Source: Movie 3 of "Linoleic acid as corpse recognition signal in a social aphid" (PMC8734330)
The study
The authors work on Tuberaphis styraci, a gall-forming social aphid with a caste of second-instar soldiers that neither grow nor reproduce but defend the colony and keep the nest clean. They keep the insects on artificial diet plates in the laboratory, watch how they respond to different objects, and analyse chemicals on the body surface to ask how dead colony mates are told from live ones.

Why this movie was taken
It is part of the basic description of soldier behaviour outside the natural gall, on an artificial diet plate. Aphids are filmed from above together with honeydew balls, the wax-coated globules of colony waste; shed skins and aphid cadavers are other kinds of colony waste. No treatment or fluorescent marker is described; the colours are those of ordinary colour video. Single view; the view changes between the first and last frames, and explanatory text is overlaid in places. Frame interval, playback speed and scale are not given.

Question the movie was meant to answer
How do soldiers behave towards honeydew balls on an artificial diet plate?

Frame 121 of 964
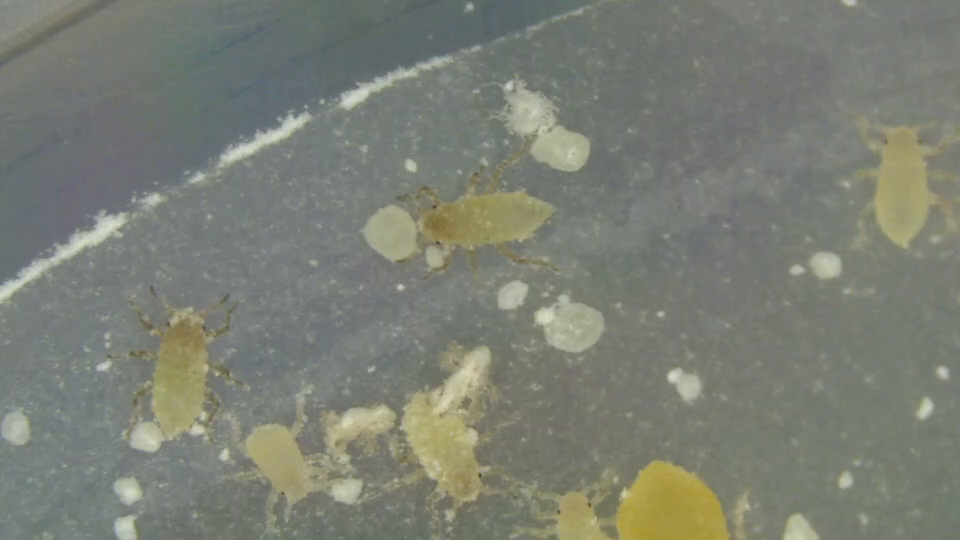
This is a small Tuberaphis styraci colony living on an artificial diet plate instead of inside its gall. Aphids take in a great deal of dilute fluid to obtain enough nutrients and excrete the surplus as sugary honeydew. In gall-forming aphids, powdery wax from the insects coats these droplets, so they roll as separate balls rather than wetting the nest and trapping the aphids or feeding mould. Sterile second-instar soldiers keep the nest clean, and in natural galls of this species they push waste steadily with their heads and drop it through openings at the bottom [PMC7806863]. The movie asks how soldiers treat honeydew balls outside the gall.

The colony now holds both waste and potential workers. Wax-coated balls of many sizes lie scattered among the aphids, and crumpled pale material nearby is probably shed skins, perhaps with cadavers. Two slender aphids with darkened heads and legs are probably soldiers; the paler, finer-legged ones are probably other nymphs, and the plump yellow one a larger, later-stage aphid. One probable soldier has its head against a ball wider than its head, with a dark-tipped antenna laid along the ball's side and a foreleg around a smaller ball, a posture suited to inspecting or pushing, though one frame cannot show whether the ball moves. The other stands with its head away from the nearest balls.

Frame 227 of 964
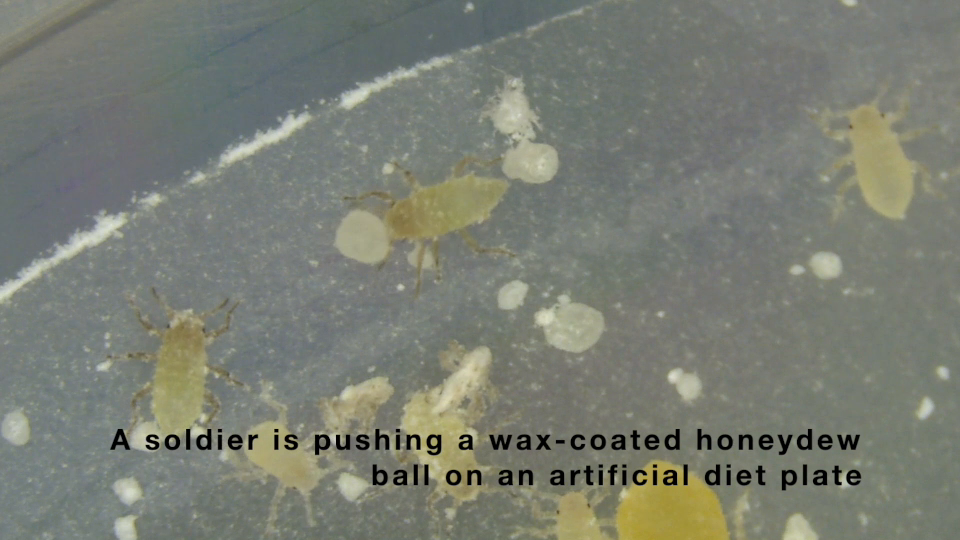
The soldier is pushing the honeydew ball, which settles the doubt left at frame 121. After a slight early backward shift, ball and head advance together by roughly a fifth of a body length, while loose balls just behind stay put, so the insect is moving its load rather than the plate shifting. The soldier keeps its head against the ball and braces its splayed legs on the plate, so the legs probably supply the thrust and the head acts as the ram. Progress is slow, and it stalls near the end as the abdomen swings sideways, perhaps to change the direction of push.

A smaller ball beside the head is carried along. A ball and waxy clump near the hindleg also jerk forward, probably snagged by that leg rather than deliberately handled.

The other soldier stays in place, and two pale nymphs shift or turn without working a ball. Pushing therefore needs neither a gall nor simultaneous action by nearby soldiers.

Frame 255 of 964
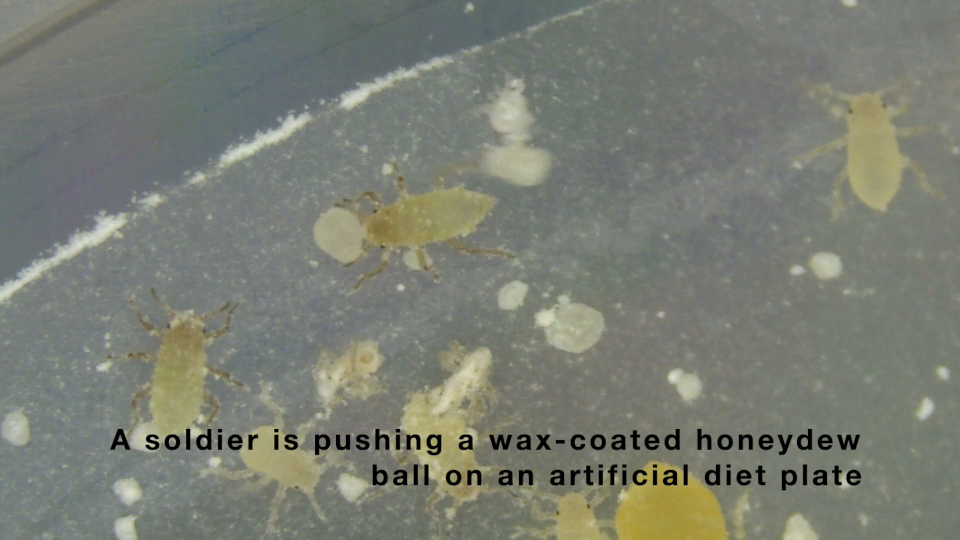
The stalled push resumes: the soldier drives the honeydew ball forward by nearly another fifth of a body length, most of it early, before slowing to a creep. Its head stays against the load. The near hindleg keeps its foothold and straightens as the body advances, which supports the idea of leg thrust delivered through the head, while a front leg on that side draws in and then reaches ahead for a new foothold.

Loose waste probably adds drag. The soldier's far hindleg stretches back to the ball behind it, which then jerks after the insect, strengthening the case for snagging. The small ball beside the head is now largely bypassed and lies beside the thorax, so its earlier movement was probably incidental.

A crumpled waste clump also lurches and turns, out of the soldier's reach; a pale nymph's outstretched leg probably caught it. Waste moving is therefore not, by itself, evidence of cleaning. The second soldier stays put.

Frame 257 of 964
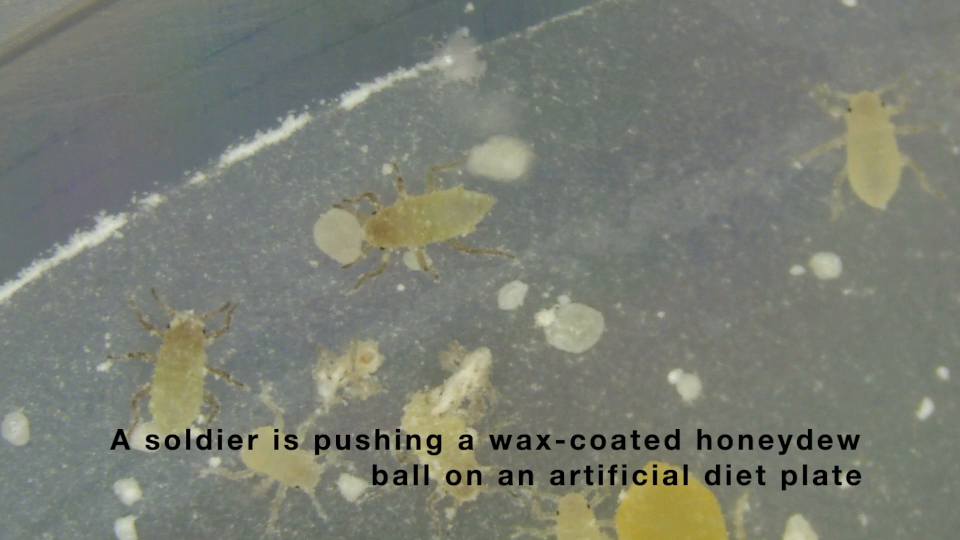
The soldier draws in its far hindleg, and the waste caught on that leg moves with it: the leg bends, the ball at its tip shifts forward by about an eighth of a body length, and the waxy clump breaks away. Within a frame or two the clump leaves the ball it was touching and shoots more than half a body length toward the plate rim, where it is still a faint smear, so it may not have come to rest.

The soldier's body and the ball at its head hardly move, so this waste is pulled by the leg's own movement rather than towed by the advancing body. The leg shortens rather than kicking outward, and the clump flies outward to the rim as well as forward, so the pull accounts for only part of its path. Sudden release of a weak, waxy contact is possible, as is static charge on light, dry wax; nothing here reports which. A single jerk of a trailing hindleg differs from the slow, sustained head-pushing, and its purpose, if any, remains unclear.

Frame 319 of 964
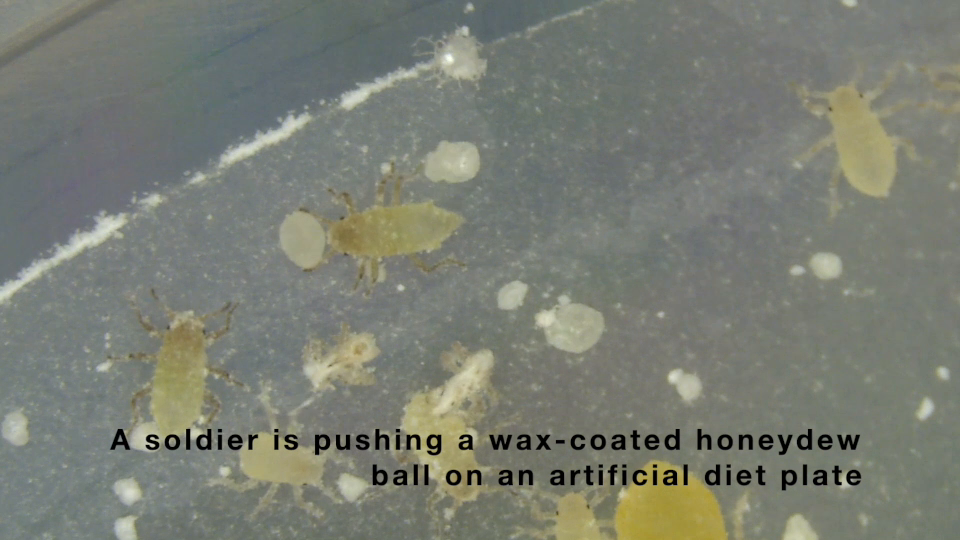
The soldier keeps working the honeydew ball forward in bouts, by almost a third of a body length: an early push, a pause with little progress while a foreleg reaches ahead, then a second surge. Its legs step at different times. The near hindleg and then the middle leg swing to new footholds, while the far middle leg's foot stays planted as the body advances past it, probably keeping thrust on the load. The abdomen swings into line behind the head, so thrust now runs more directly along the body.

The far hindleg stretches as the trailing ball stays put, then draws in, and the ball lurches forward. This again favours snagging, probably on sticky wax or honeydew.

The small ball by the thorax was not bypassed, as noted earlier; it still travels with the soldier, probably stuck to it. The flung "waxy clump" rests at the rim and shows thin, leg-like projections, so it is probably a shed skin or small cadaver. The second soldier stays idle.

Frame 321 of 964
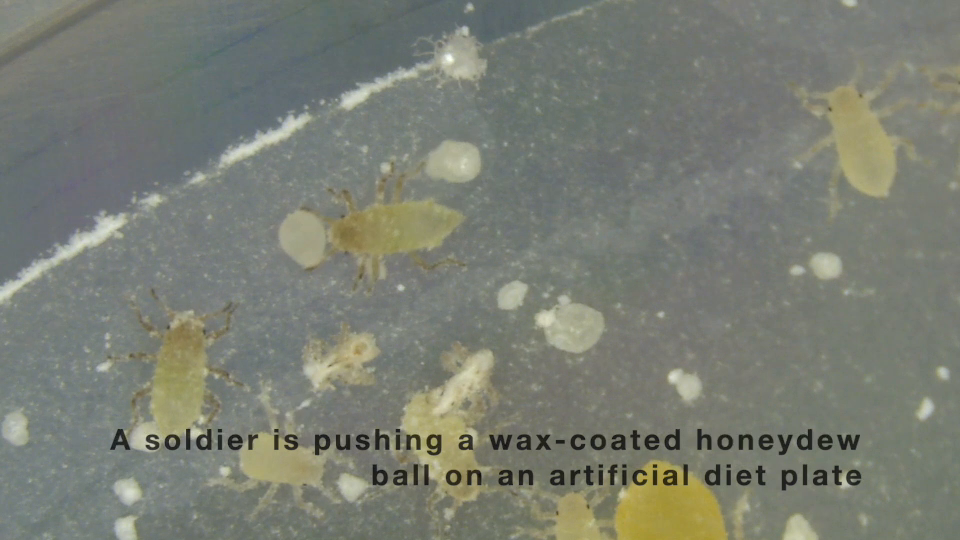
The soldier has not visibly advanced its load over these two frames. Its head stays against the honeydew ball, its legs hold the same splayed footholds, and the trailing ball remains beside the far hindleg. The second soldier and the pale nymphs also keep their postures. The only clear change is the fading caption, which is not a response by the colony.

The interval is too short compared with the earlier bouts of pushing to tell a pause from slow, continuing effort. The soldier's contact with the ball does show that it has not abandoned the load, and its legs may still be pressing without overcoming drag from the plate or the waste stuck to it.

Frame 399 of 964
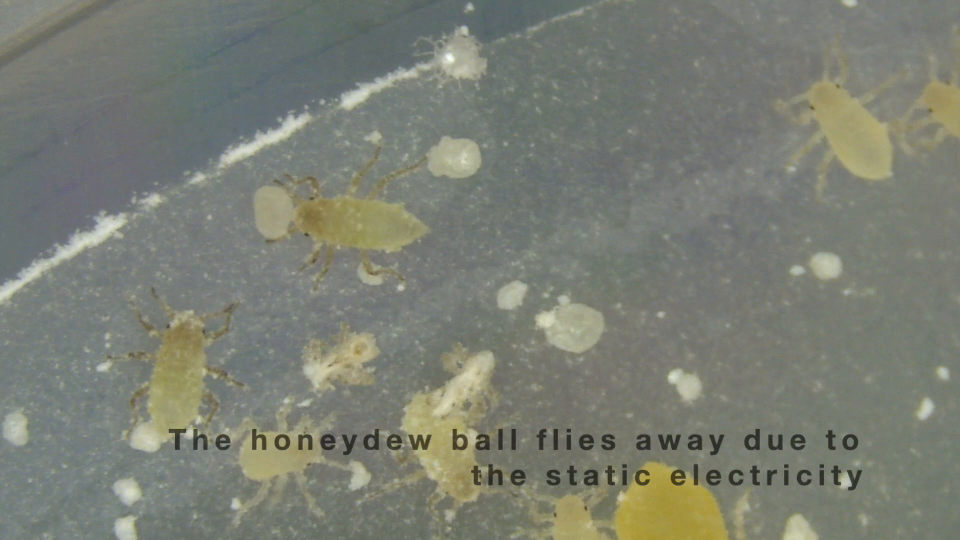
The soldier steers its load, then pushes again, so the stillness at frame 321 was a pause. At first the ball and head swing toward the rim with little forward progress, while a near-side front leg and then the far middle leg swing to new footholds. Only later do ball and body surge together, by about a quarter of a body length. The planted near-side hindleg and middle leg fall back as this surge begins, and then each is drawn in and set down farther forward while the body keeps advancing. Turning before thrusting probably lets the insect redirect a load that it can only ram, and stepping one leg at a time probably keeps some thrust on it.

The trailing ball stays put as the far hindleg stretches back to it, and the small ball by the thorax now lags beside the near hindleg, so neither attachment is rigid.

The authors' caption blames static electricity for a ball flying away, though none has flown in this interval. If dry wax can hold charge, the clump's leap at frame 257 may also have been electrostatic.

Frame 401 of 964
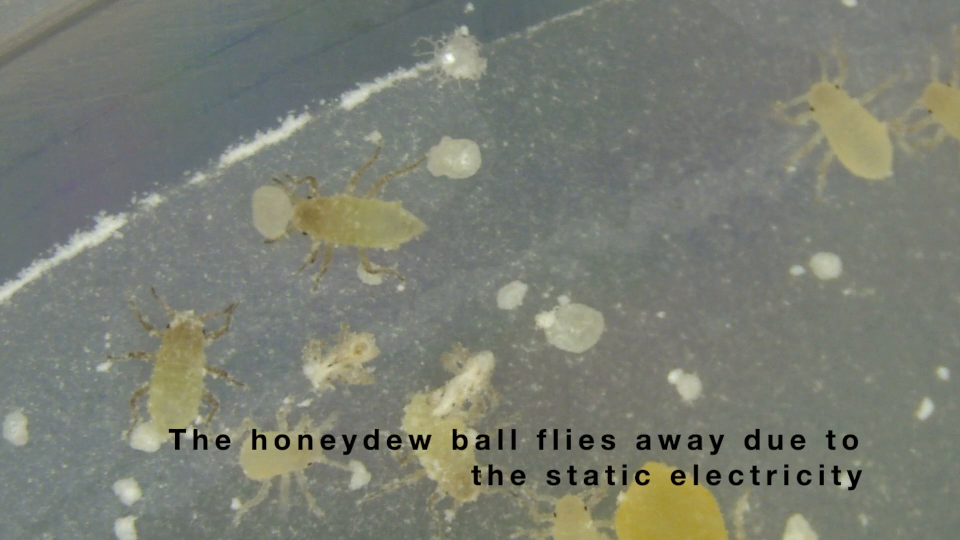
The soldier is still braced behind its honeydew ball. Head, ball and abdomen may creep toward the rim together by about a hundredth of a body length while the feet hold their places, which would fit the tail end of the last surge, but so small a shift is close to what two frames can resolve. The far hindleg stays stretched back to the trailing ball, which does not follow, so any pull through that contact is still too weak to move it.

No ball has flown: the pushed ball remains at the head and the loose balls keep their places, so the static electricity named in the caption has no visible effect yet. Any charge on the dry wax is not overcoming the adhesion and contacts holding the waste in place. The second soldier remains idle, and the neighbouring nymphs do not respond.

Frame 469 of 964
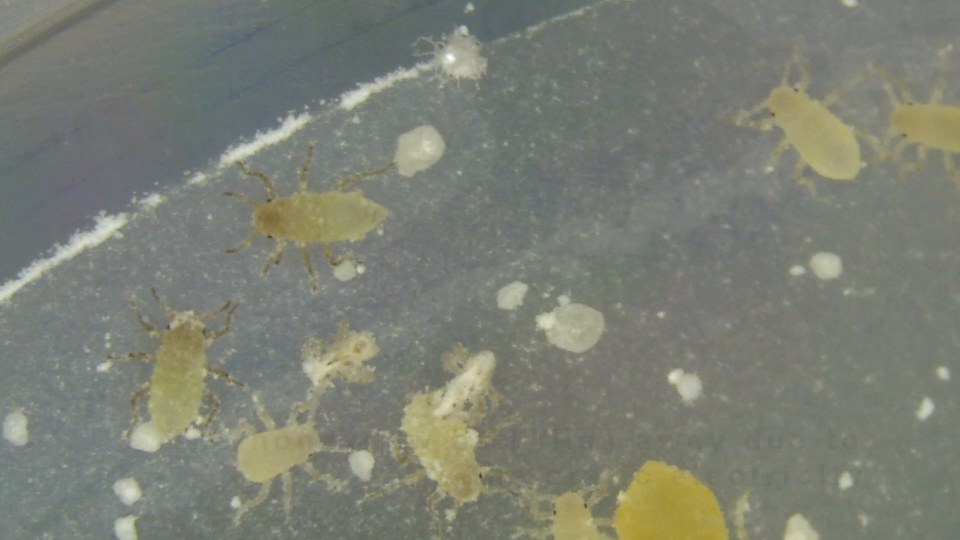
The soldier has lost its load: after one more push, the honeydew ball leaves its head abruptly and does not reappear anywhere in view. First the body creeps ahead and the ball changes from an oval to a rounder outline, so it probably rolls or tips while still touching the head. Then, between frames 427 and 429, it is gone, while the head has not yet advanced and both antennae still stand where they had flanked it. Steady head-pushing has never moved waste that fast, so this fits the authors' account that static electricity carried it off, with low weight and dry wax probably helping. Charge itself is not visible. A far-side foreleg swings forward only after the ball has left, which gives little support to a foreleg flick, though one hidden between frames cannot be excluded.

The soldier then moves forward by about a tenth of a body length and stops with its antennae spread around empty space, without taking another ball.

Earlier, as the far hindleg draws in, the trailing ball whips round its tip by about two-fifths of a body length toward the rim, stands on end there, then sinks partway back; leg pull and charge could both contribute. The small ball by the near hindleg is dragged along just after the load disappears, as that leg draws in. The second soldier stays idle, while two pale nymphs walk forward without handling waste.

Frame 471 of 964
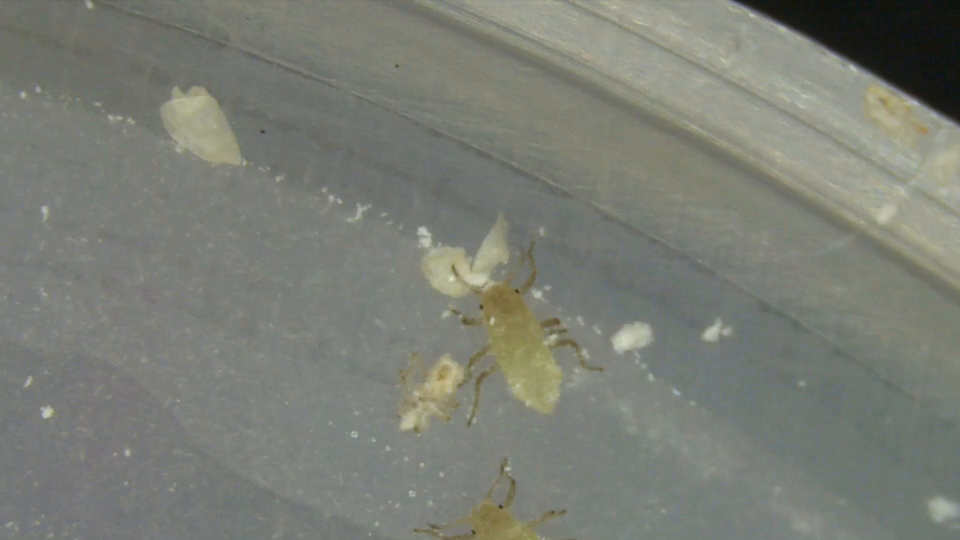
The film has cut to another part of a plate, so the change of animals and waste is not something the colony did, and whether this soldier is one of the earlier two cannot be known. Here a slender aphid with darkened legs, probably a soldier, stands near the rim with its head at two pale waste pieces, one rounded and one pointed. Its antennae or forelegs reach around them and its legs are splayed, a posture suited to inspecting or pushing, but no movement can yet be judged.

The pieces look more like folded shells than full balls, as does a larger one farther along the rim, so they may be honeydew balls that have dried or collapsed within their wax coats; shed skin is an alternative. A crumpled clump with leg-like parts beside the soldier is probably a shed skin or cadaver. Waste and wax crumbs line the rim, where pushed objects could collect, though their route there is unseen. A second probable soldier faces the same way behind it.

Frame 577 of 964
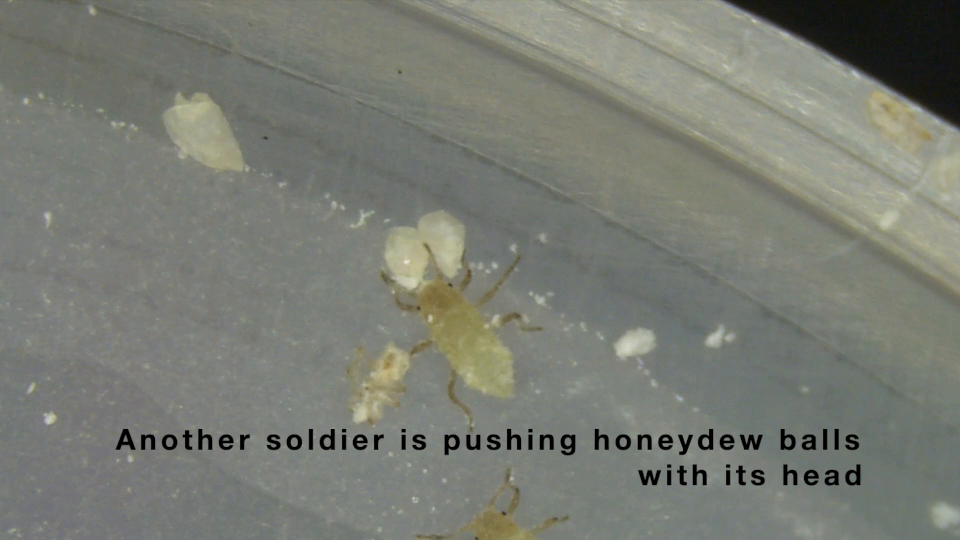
This soldier is also pushing with its head, and the authors' caption identifies it as another individual, so the behaviour is not one insect's quirk. After a slight backward shift and some re-stepping, it swings its head and load to one side. The abdomen follows later, so the body ends up nearly half a body length farther along the rim, again suggesting steering before thrust.

The two waste pieces travel as a pair, probably stuck together by wax at the head. The pointed piece turns to show a broad, rounded face, which corrects my shed-skin alternative at frame 471: it fits the caption's honeydew balls, perhaps partly flattened. An antenna lies across them, possibly sampling touch or surface chemistry.

The probable shed skin or cadaver tilts as a middle leg stretches to it, then follows the soldier, so it is probably snagged. The second probable soldier stays idle.

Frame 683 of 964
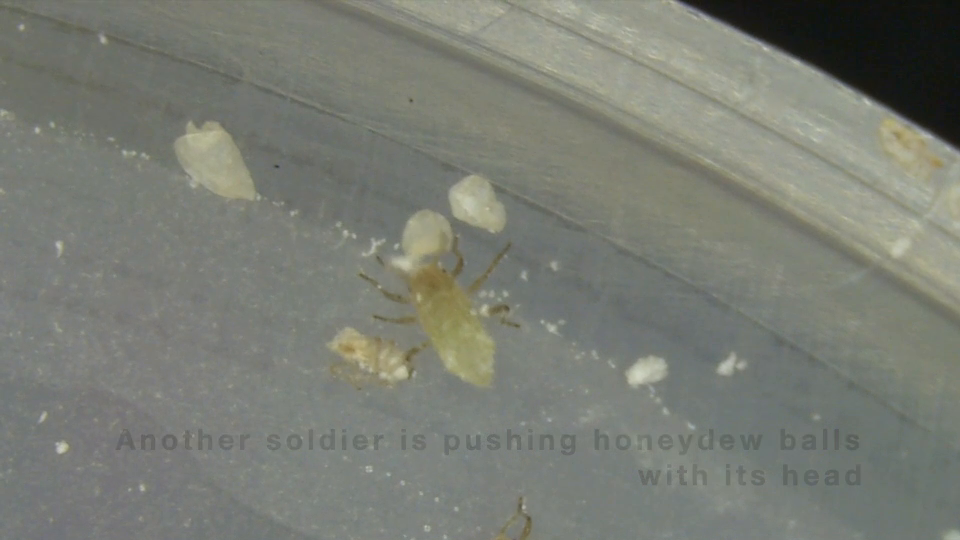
The second soldier drives its load by about a third of a body length, mostly toward the rim, in two bouts separated by a near-standstill. In the first bout the two honeydew balls part suddenly: the larger one turns edge-on and then, between frames 593 and 595, snaps about a quarter of a body length ahead while the soldier's head hardly moves. The "pair, probably stuck together by wax" at frame 577 was therefore only weakly joined. Off-centre thrust may have tipped the piece until its contact gave way, or static charge may have pulled it off, as the authors say for the first soldier's ball.

Before the second bout, a foreleg swings out toward the larger ball at frames 631 to 635, and the ball shifts and turns at that moment, so a foreleg probably knocked it. The soldier then leaves it lying just out of reach while the second bout carries only the rounded ball; it has not turned to recover the other.

The probable shed skin or cadaver jumps after the soldier, then swings round rapidly during the second bout and ends against a hindleg. Such jerks around a trailing leg support snagging over deliberate handling. The idle aphid behind holds its place, slipping out of view only because the framing drifts.

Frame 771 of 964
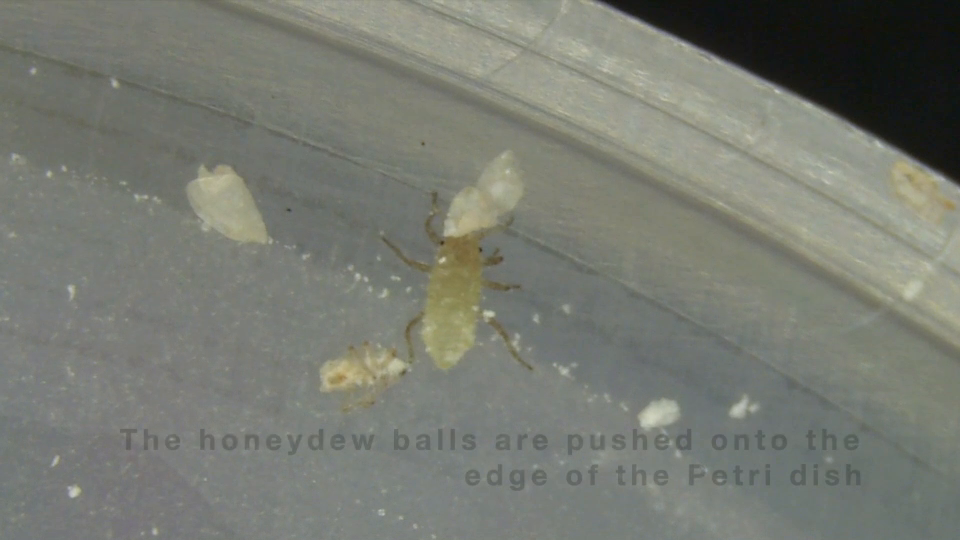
The second soldier has brought both honeydew balls to the dish's edge, so its pushing now clears waste from the feeding surface. Its head gains about three-fifths of a body length toward the rim, quickly at first, then slowly while it turns, then in another steady push. The turn, by nearly 40 degrees, lines its body up behind the larger ball that had slipped aside and gathers it back into the load, so a lost piece can be recovered, whether by seeking it or by running into it.

Where the floor meets the rim, the larger ball turns edge-on, blurs and then swings to point outward, so it probably tips over while the rounded ball transmits the thrust. The head still holds both there, with the antennae and forelegs at either side. In natural galls of this species, soldiers push waste out through openings [PMC7806863]; here the edge may simply be where steady pushing ends, as this cannot show that the soldier aims for it.

The probable shed skin or cadaver stays at the trailing hindleg and jerks after it once, again favouring snagging.

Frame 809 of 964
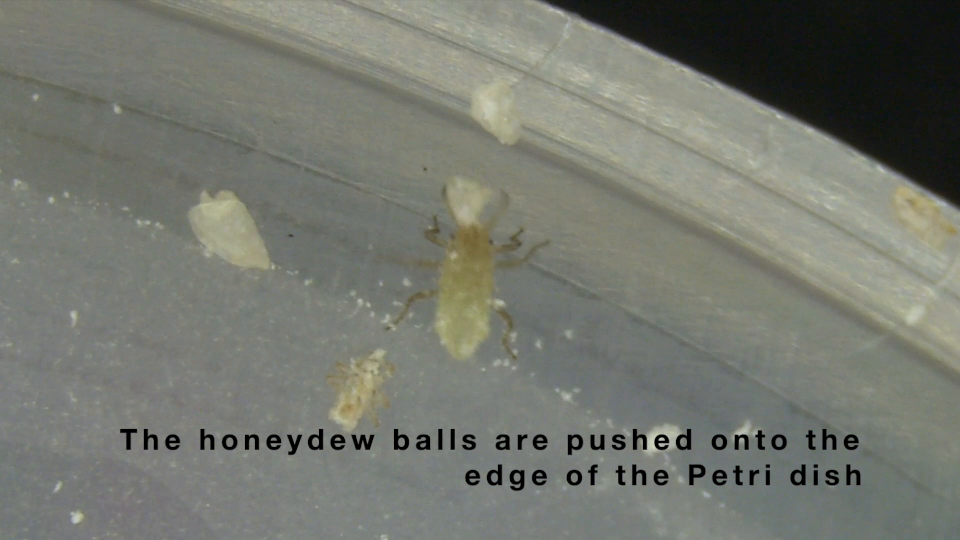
The second soldier now gets one honeydew ball off the floor and well onto the rim. It gains roughly a third of a body length, mostly by creeping, with its hindlegs drawn in to new footholds. Between frames 791 and 793 the larger ball leaves the rounded one, lands about two-thirds of a body length farther out on the rim, and stays there. Only that ball has been transferred.

The head does not advance during the jump, so steady ramming alone does not explain it. Thrust may have broken a weak waxy contact, after which stored strain or charge on dry wax and plastic could have carried the light ball away and held it there. The first soldier's load vanished as abruptly. The forelegs hold the same bent posture just before and just after the jump, so a foreleg flick has no visible support.

The soldier keeps pushing the rounded ball, which has turned to a narrower outline at its head. The probable shed skin or cadaver swung free of its hindleg before the jump and now stays behind unattended, again indicating snagging.

